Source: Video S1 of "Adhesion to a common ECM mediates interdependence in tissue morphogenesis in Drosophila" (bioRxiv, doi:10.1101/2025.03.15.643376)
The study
The authors image living Drosophila embryos during the stages of epidermal dorsal closure, and ask how development of the tracheal (respiratory) system relates to that of neighbouring tissues. The tracheal system includes two main multicellular tubes, the dorsal trunks, one on each side of the embryo, with dorsal branches and ventral (ganglionic and visceral) branches connected to them.

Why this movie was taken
It is part of the basic description of the tracheal system in an embryo with no experimental perturbation. Tracheal cells express the membrane marker CD4::mIFP (infrared fluorescent protein, shown in greyscale) under btl-gal4. Imaging was by MuVi-SPIM light-sheet microscopy. Three labelled views: dorsal (top left), ventral (bottom left) and cross-section (top right), the last cut between the 5th and 6th branch counted from the anterior. The epidermis is not labelled. The printed clock runs from 0 to 99 min; the methods give 2 min per frame for light-sheet imaging, but about 100 distinct frames suggest about 1 min, so the interval is unsure. Scale bar 100 µm.

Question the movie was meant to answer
How do the position and shape of the trunks and branches compare over time in the three views?

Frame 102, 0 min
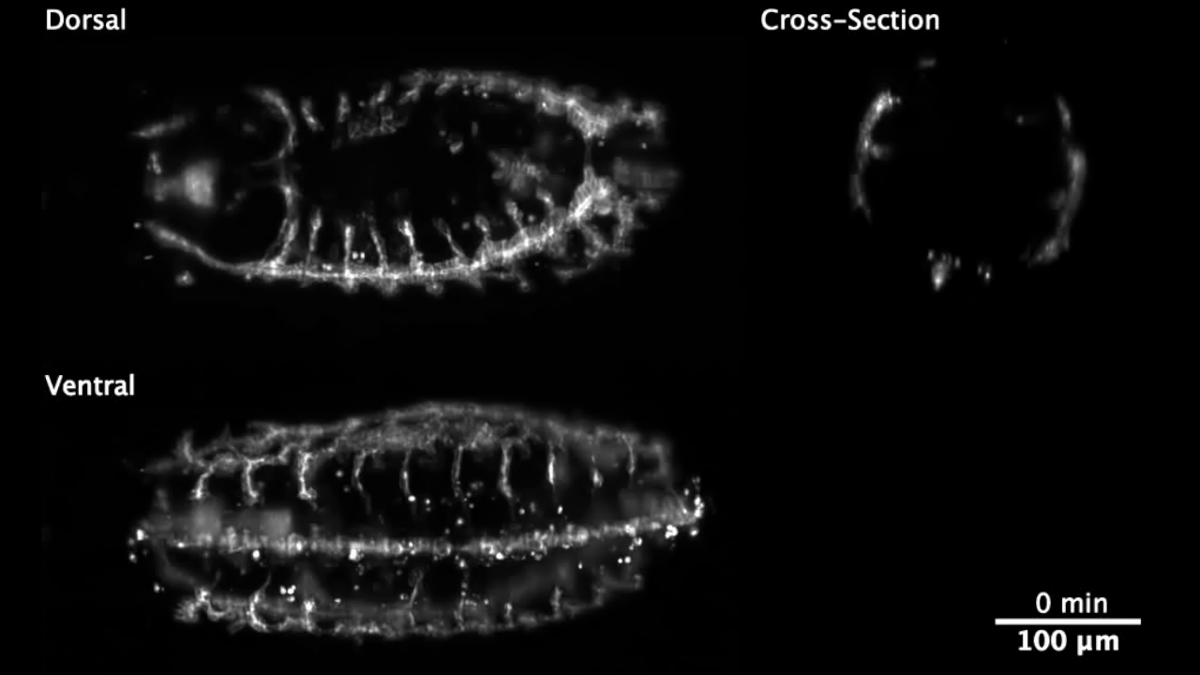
The Drosophila tracheal system is a branched epithelial network that will carry air to the tissues. It arises from segmental placodes whose cells invaginate and then, as known from other work, migrate without dividing toward Branchless/FGF, sensed by the Breathless receptor. Fusion cells join neighbouring units into the two dorsal trunks. Dorsal branches are led by tip cells and lengthen as stalk cells rearrange, while ganglionic branches head for the nerve cord. During dorsal closure, the epidermis advances over the amnioserosa toward the dorsal midline. Both tissues are unlabelled here, so this movie can show only the tracheal side: whether trunks and branches move or change shape together.

The trunk is already continuous along the clearer side, so much of its fusion is probably complete. The trunks bow around the flanks and the cross-section cuts tracheal tissue as two lateral arcs roughly 150 µm apart, with a wide dorsal gap broken only by one isolated spot, probably a branch tip. Most dorsal branches are short stalks with swollen ends, probably the tip cells, still far from their contralateral partners. The two ends of the row are ahead: the most anterior pair already arches close to the midline, and a thin strand already links the posterior trunk ends across it. Ventrally, segmental branches extend medially but stop short of a labelled midline strip, probably midline glia, some of which also use Btl (PMC3634451), rather than trachea.

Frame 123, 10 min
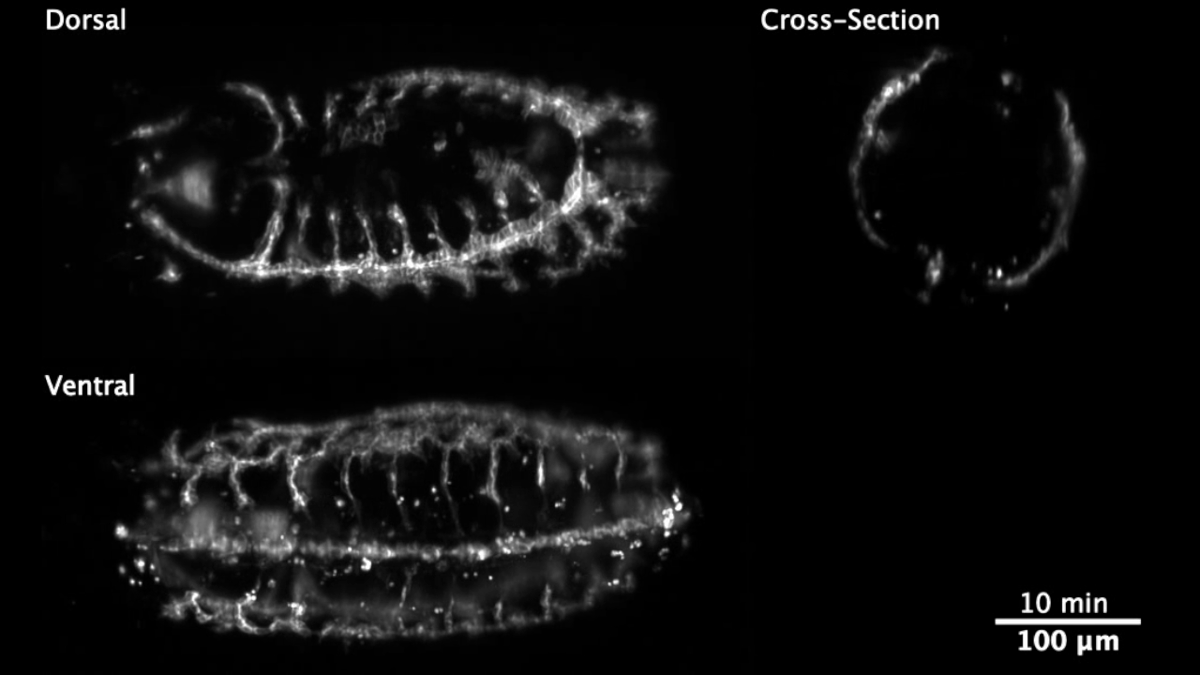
The trunks are already converging dorsally while the ganglionic branches lengthen toward the nerve cord. In the mid-body, the clearer trunk moves about 5 µm toward the dorsal midline. The opposite trunk lies at the edge of the dorsal view, where its movement is mostly in depth; it hardly shifts in that view but rises about 5 µm in cross-section. Both sides move dorsally, so a simple roll of the embryo is unlikely. Dorsal branch tips advance further, roughly 6–11 µm, so they probably add some elongation to passive carriage, but they keep their swollen ends and remain far from most partners. Ventrally, several mid-body branches trail a thinner extension closer to the midline strip, probably a tip cell pulling a narrowing stalk.

Trunks, branches and midline strip also shift together roughly 6–11 µm toward the head. So coherent a shift points to movement of the embryo or its body wall, rather than independent tracheal migration, although diffuse signal inside the head barely follows.

The arcs look longer in cross-section, but this shift probably carried nearby branches into the cutting plane, and it may exaggerate the rise of the trunk profile.

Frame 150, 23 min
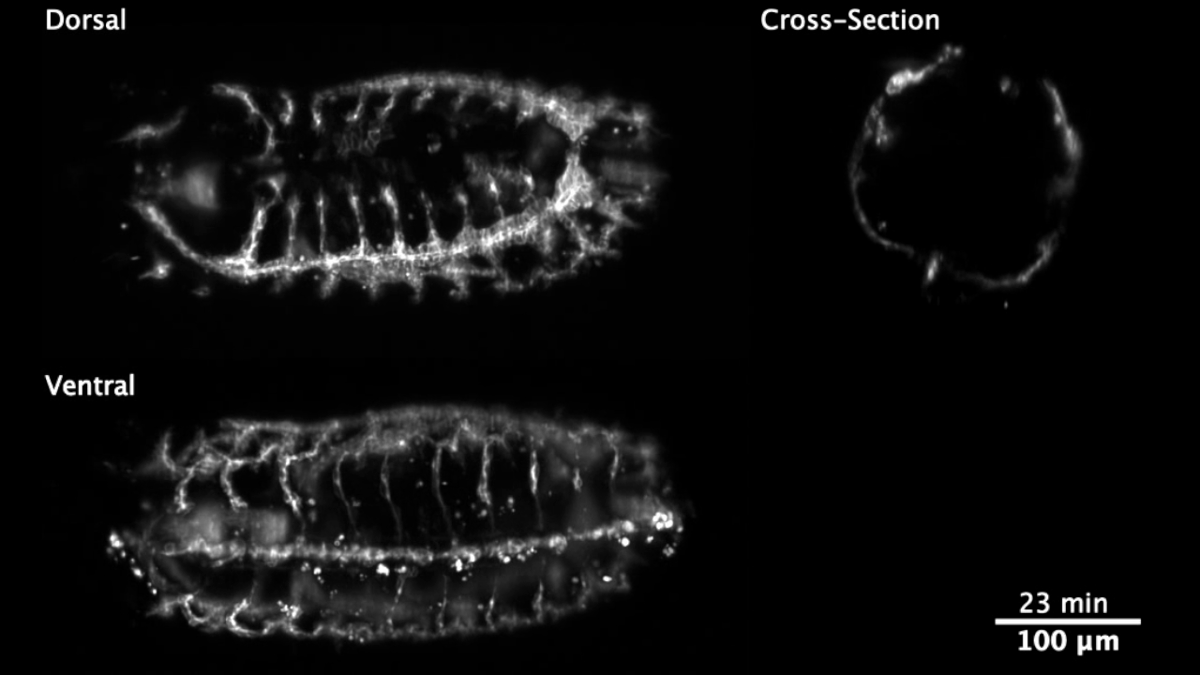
The two trunks keep converging dorsally and carry their dorsal branches with them, while the branches also elongate. In the mid-body the clearer trunk moves about 6–7 µm toward the midline and its opposite about 3 µm, while the anterior part stays more lateral. The two sides move in opposite directions, which argues against a simple roll of the embryo. Most dorsal tips on the clearer side advance 9–15 µm, so roughly half of their progress comes from movement of the base and the rest from lengthening of the branch, probably tip-cell migration with stalk rearrangement. Closing epidermis could be carrying the trunks, or the branches could be pulling them; this label cannot separate the two.

Ganglionic branches keep extending the opposite way, their thin stalks now nearing the midline strip. In cross-section, tracheal tissue accordingly reaches further both dorsally and ventrally, so the network is spreading around the body wall. Some of that gain may still be branches entering the plane, since the mid-body network slides roughly 5–8 µm further headward, while the caudal ends move only about 3 µm. That difference suggests tissue deformation as well as whole-embryo drift.

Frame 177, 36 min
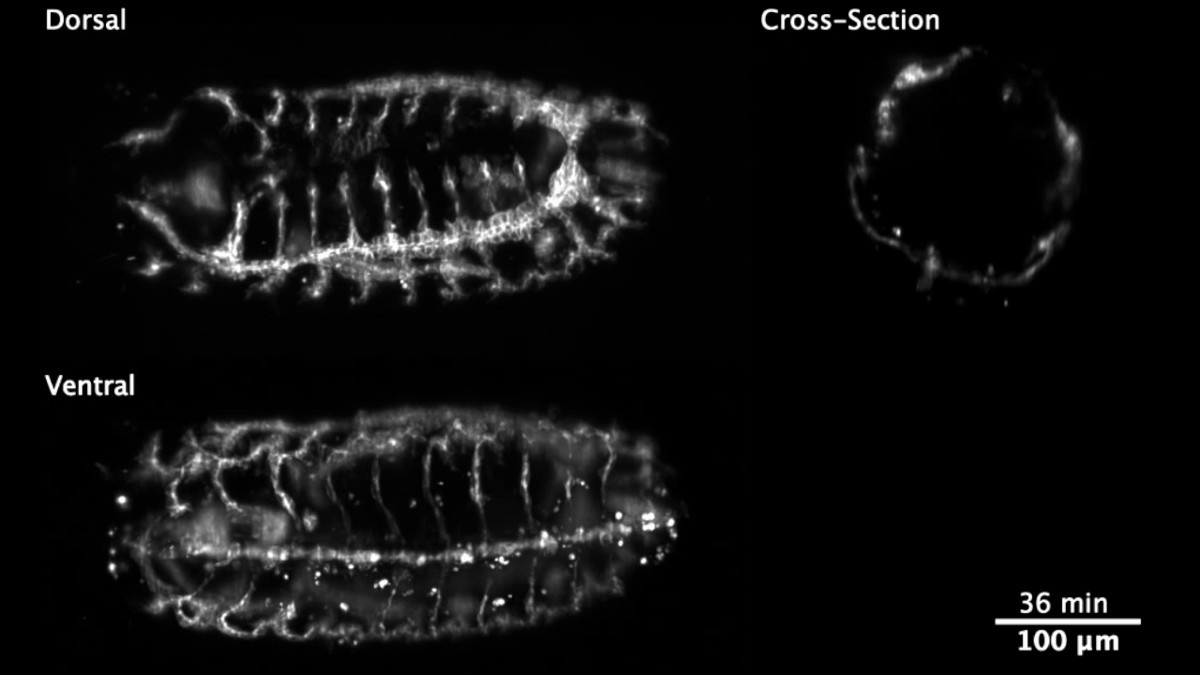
Trunk convergence continues, and the dorsal branches keep adding growth of their own. In the mid-body, the clearer trunk moves roughly 6–7 µm dorsally and the opposite one about 2 µm in dorsal view, while the mid-body tips on the clearer side advance 7–13 µm, more than their bases. Tip-cell migration and stalk stretching or cell rearrangement probably supply the difference, on top of passive carriage. The anterior trunk still lags laterally. There, the arched dorsal branch slides headward at its base while its tip stays near its partner, so it tilts, as if the tip were held at the midline.

The ganglionic branches have almost reached the midline strip with thin stalks, so the network spreads dorsally and ventrally at once. The headward slide also persists, strongest anteriorly and weak at the posterior end, favouring body deformation over pure drift. In cross-section, one dorsal end creeps medially while the opposite arc fades dorsally; that loss is probably a branch leaving the plane, not retraction.

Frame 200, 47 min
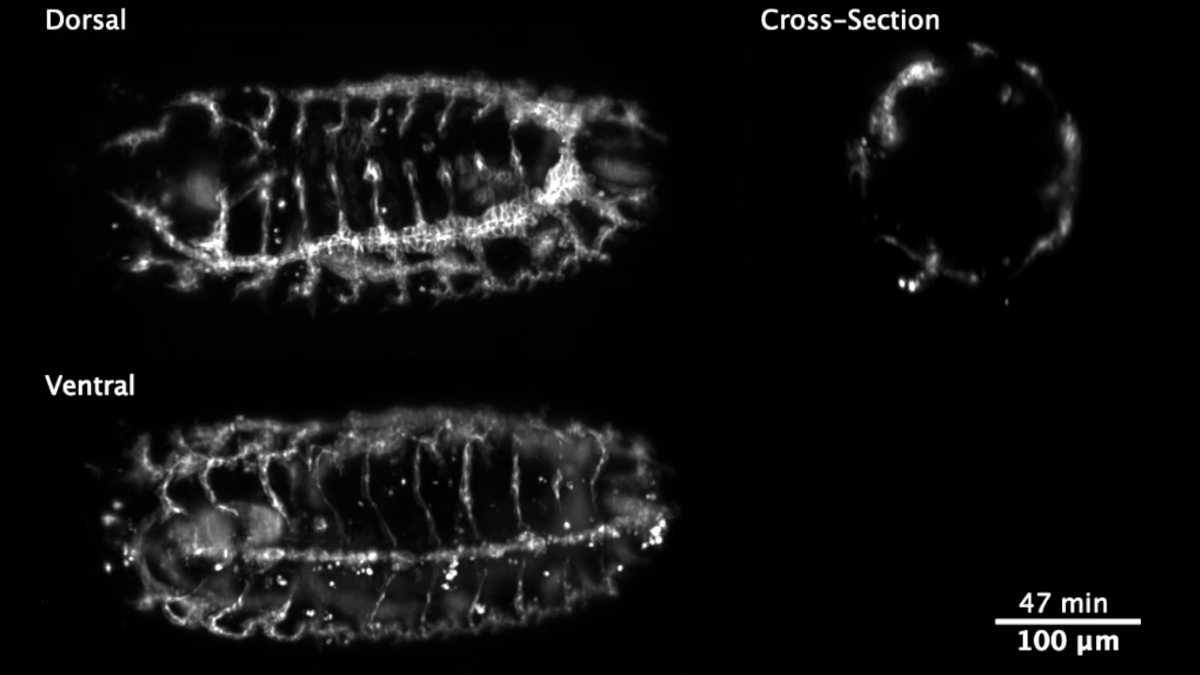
The trunks continue to converge dorsally while the network is increasingly stretched along the body axis. In the mid-body, the clearer trunk and its branch bases move roughly 4–6 µm dorsally and their swollen tips roughly 6–8 µm, so most tip progress is carriage and the branches lengthen only slightly. Opposite tips creep a few micrometres inward, and the midline gap narrows. The rearmost dorsal pair, just ahead of the posterior trunk ends, is already linked across the midline from about 40 min by a faint thin process, perhaps a tip-cell protrusion, while mid-body pairs remain apart.

Anterior branch bases slide roughly 8–11 µm toward the head, those further back 5–7 µm, and the caudal ends only 1–4 µm, so branch spacing widens slightly. Ventral branches slide more uniformly. Head involution, which accompanies dorsal closure in other work (PMC9553006), could be pulling the dorsal tissue forward, but the epidermis is unlabelled. The most anterior arch keeps tilting as its base outruns its tip, consistent with a tethered tip.

Ganglionic branches stay thin and close to the midline strip, with little clear new extension. In cross-section, tracheal fragments lie closer across the dorsal gap, while the ventrolateral arc breaks up; both partly reflect branches sliding through the plane, not retraction.

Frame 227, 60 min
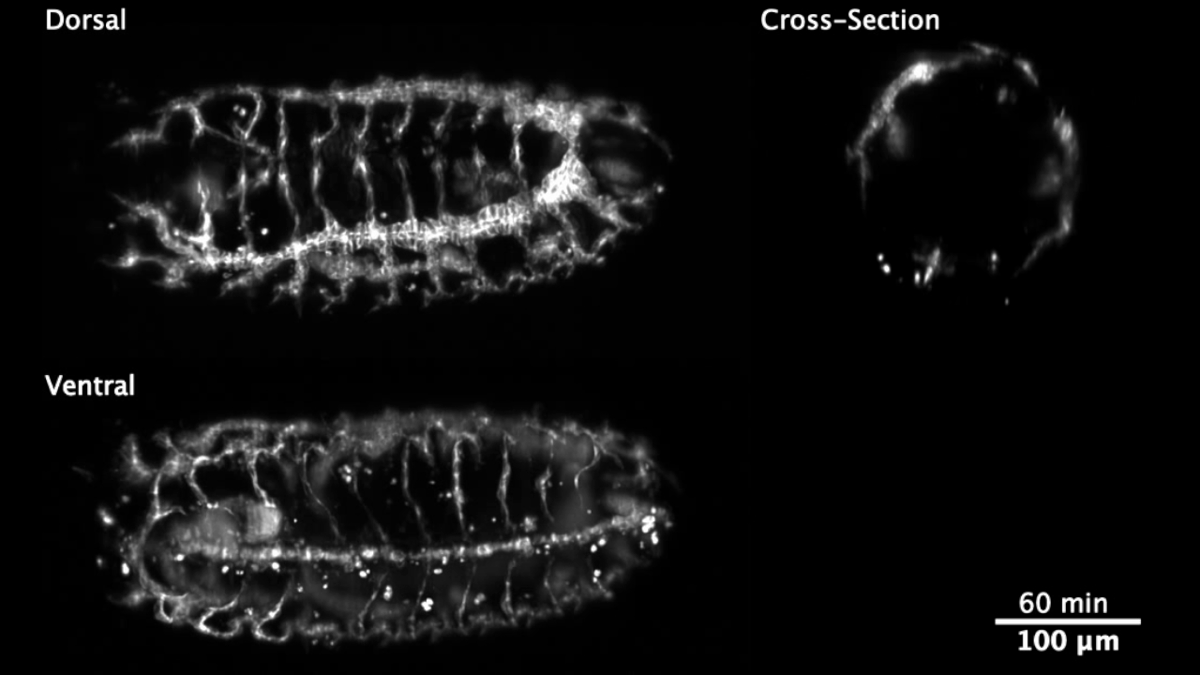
The dorsal branches are now bridging the midline, from both ends of the open region rather than from one. Around 50–58 min, tip cells from opposite sides meet in the anterior mid-body, and over the same minutes the rearmost pair, just ahead of the posterior trunk ends, thickens into a continuous bridge. By 60 min several pairs form nearly unbroken lines from trunk to trunk, whereas posterior mid-body pairs and the foremost pair remain open. In other work, the closing epidermis zips simultaneously from its anterior and posterior ends (PMC3620322), so this order fits tips being brought together by that movement; specialised fusion cells then join the tubes. Here only apposition is visible, not a shared lumen.

The trunks move dorsally only slightly, so most of the gap closes through the branches, especially those opposite the clearer side, as their tips advance and stalks lengthen. Branches still slide headward, roughly 8–12 µm anteriorly and 4–6 µm further back. The most anterior oblique branch lengthens while its midline end stays put, supporting a tethered tip.

Ganglionic branches stay near the midline strip with little clear extension. In cross-section, one lateral arc now continues almost to the dorsal midline, consistent with bridging, though the headward slide also changes which branch is cut.

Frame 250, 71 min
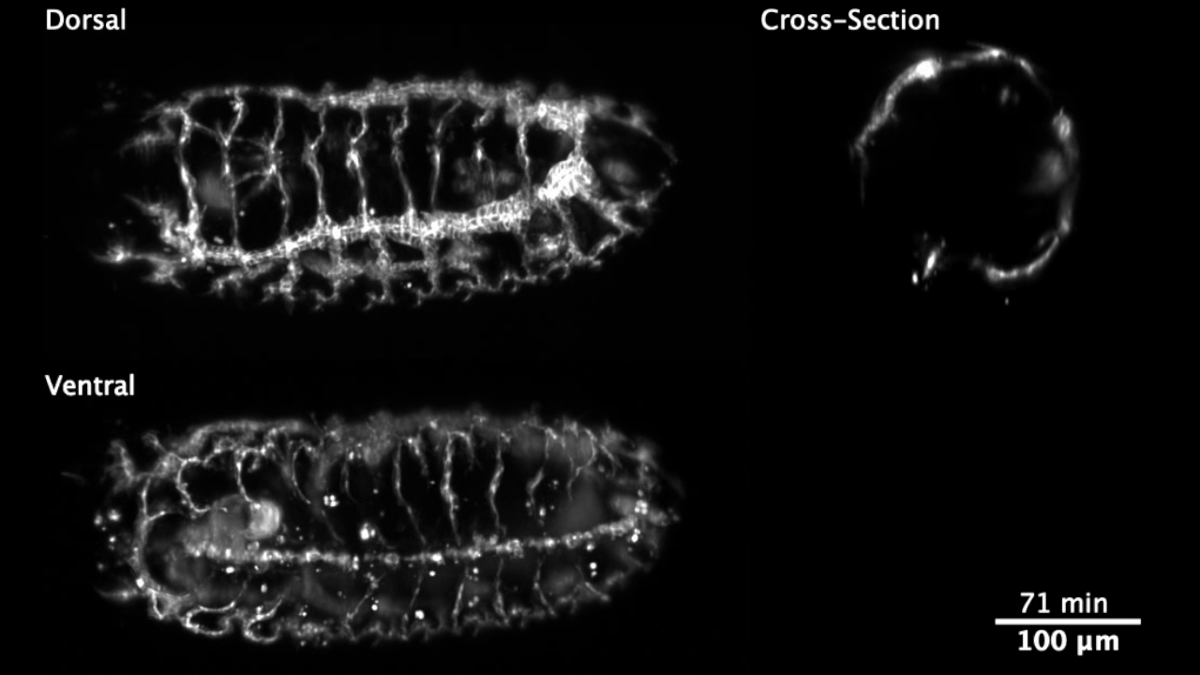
Dorsal bridging now reaches the foremost trunk-connected branches: the pair still open behind the head at 60 min forms a nearly continuous line by about 67–70 min. Most mid-body pairs now span trunk to trunk. One posterior pair, lying between already bridged pairs on either side, still looks incomplete, so closing proceeds inward from both ends. Lumen connection remains unresolved.

Just behind the foremost pair, thin strands fan out from a midline junction toward neighbouring branches. The junction largely holds its position while nearby bases slide headward, so these are probably tethered cells being stretched, though new terminal-cell extensions could look similar.

The clearer trunk moves about 5 µm dorsally in the mid-body. Its opposite hardly shifts in dorsal view, but in cross-section it rises about 3 µm, so it still moves dorsally around the flank, although tissue sliding through the plane could contribute. Anterior branches slide roughly 5–13 µm headward while the caudal ends drift about 3 µm the other way, so axial stretching continues.

Ganglionic branches show no clear extension. The cross-section's dorsal arc is nearly continuous, matching bridging; its longer ventral arc probably reflects a branch sliding into plane.

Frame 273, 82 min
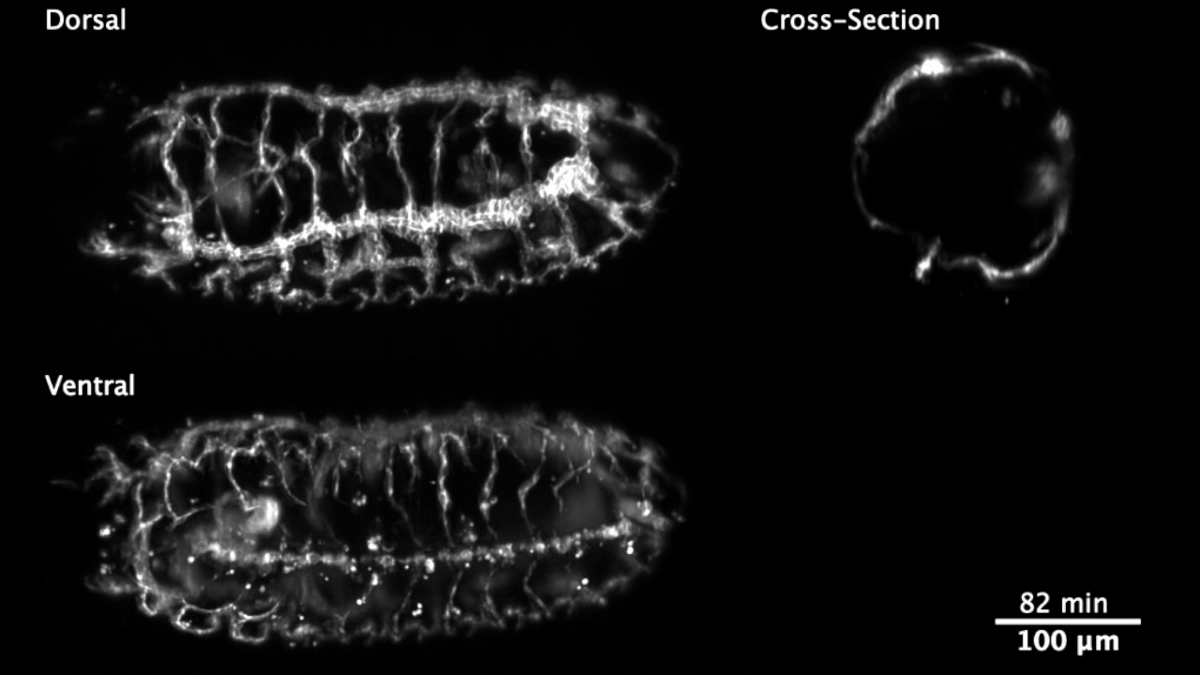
The tracheal network has largely finished bridging dorsally and is now being remodelled by continuing tissue movement. In the mid-body the trunks come roughly 4–7 µm closer together, with the clearer one moving dorsally and its opposite bending inward. The spanning branches shorten accordingly; carriage by surrounding tissue and tension in the joined branches could both contribute. The posterior pair still looks incomplete.

Anterior branches keep sliding headward, by roughly 5–13 µm, while posterior ones barely move. A diffuse deep body beneath them goes the other way, about 11 µm tailward, so inner and outer tissues are sliding past each other; head involution could do this, but the body is not identifiable here. The second pair straightens into a line by about 80 min, but the junction behind it lags. From about 76 min its strands form a small loop, and one strand reaches obliquely toward the foremost pair. Tethered cells being dragged out would explain this, though terminal-cell outgrowth remains possible.

In cross-section, a thin lateral arc fills in until the trachea nearly encircles the body. Ganglionic branches show little clear extension, so this is probably mainly branches sliding into the plane, rather than rapid new growth.

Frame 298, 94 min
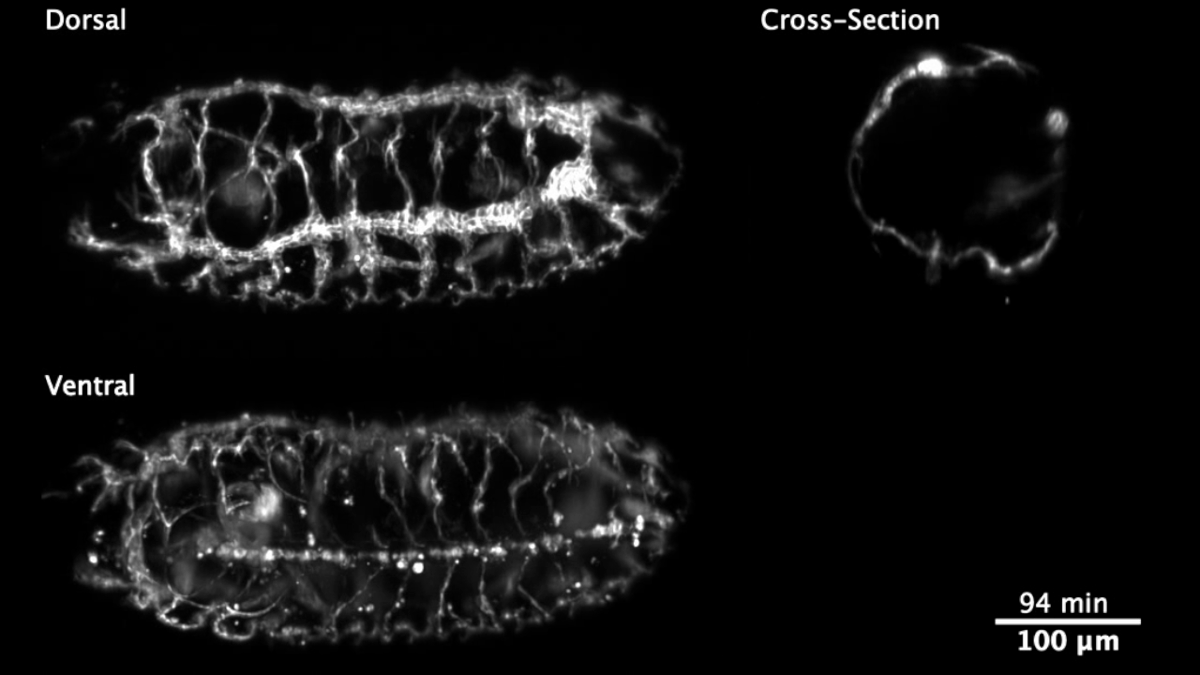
The joined tracheal network is now being deformed more than extended. Foremost bridges slide roughly 9–13 µm headward, mid-body ones less, and the posterior trunks barely move. The mid-body trunks converge little further: the clearer one has stopped, while its opposite still creeps a few micrometres dorsally. The posterior pair that lagged looks closer to a continuous line, though diffuse signal from deeper tissue obscures its junction.

Between the second and third bridges a rounded window opens as their lower halves bow apart and an oblique strand tightens along its edge. The small strand loop persists beside the junction as a separate ring. Because the strands rearrange gradually while their bases keep moving, stretching of tethered cells now seems likelier than outgrowth. The diffuse deep body now lies within the window because it keeps drifting tailward, about 7 µm, as the bridges go headward; whether it also presses outward cannot be judged.

Ganglionic branches slant with no clear new extension. Anteriorly the midline strip stays put while branch bases move headward; further back the strip itself slides headward, so it is shortening, probably nerve-cord condensation (PMC9905486). In cross-section, one lateral arc thins and breaks, leaving an isolated round profile, probably the trunk; this supports branches crossing the plane rather than a growing or retracting ring.

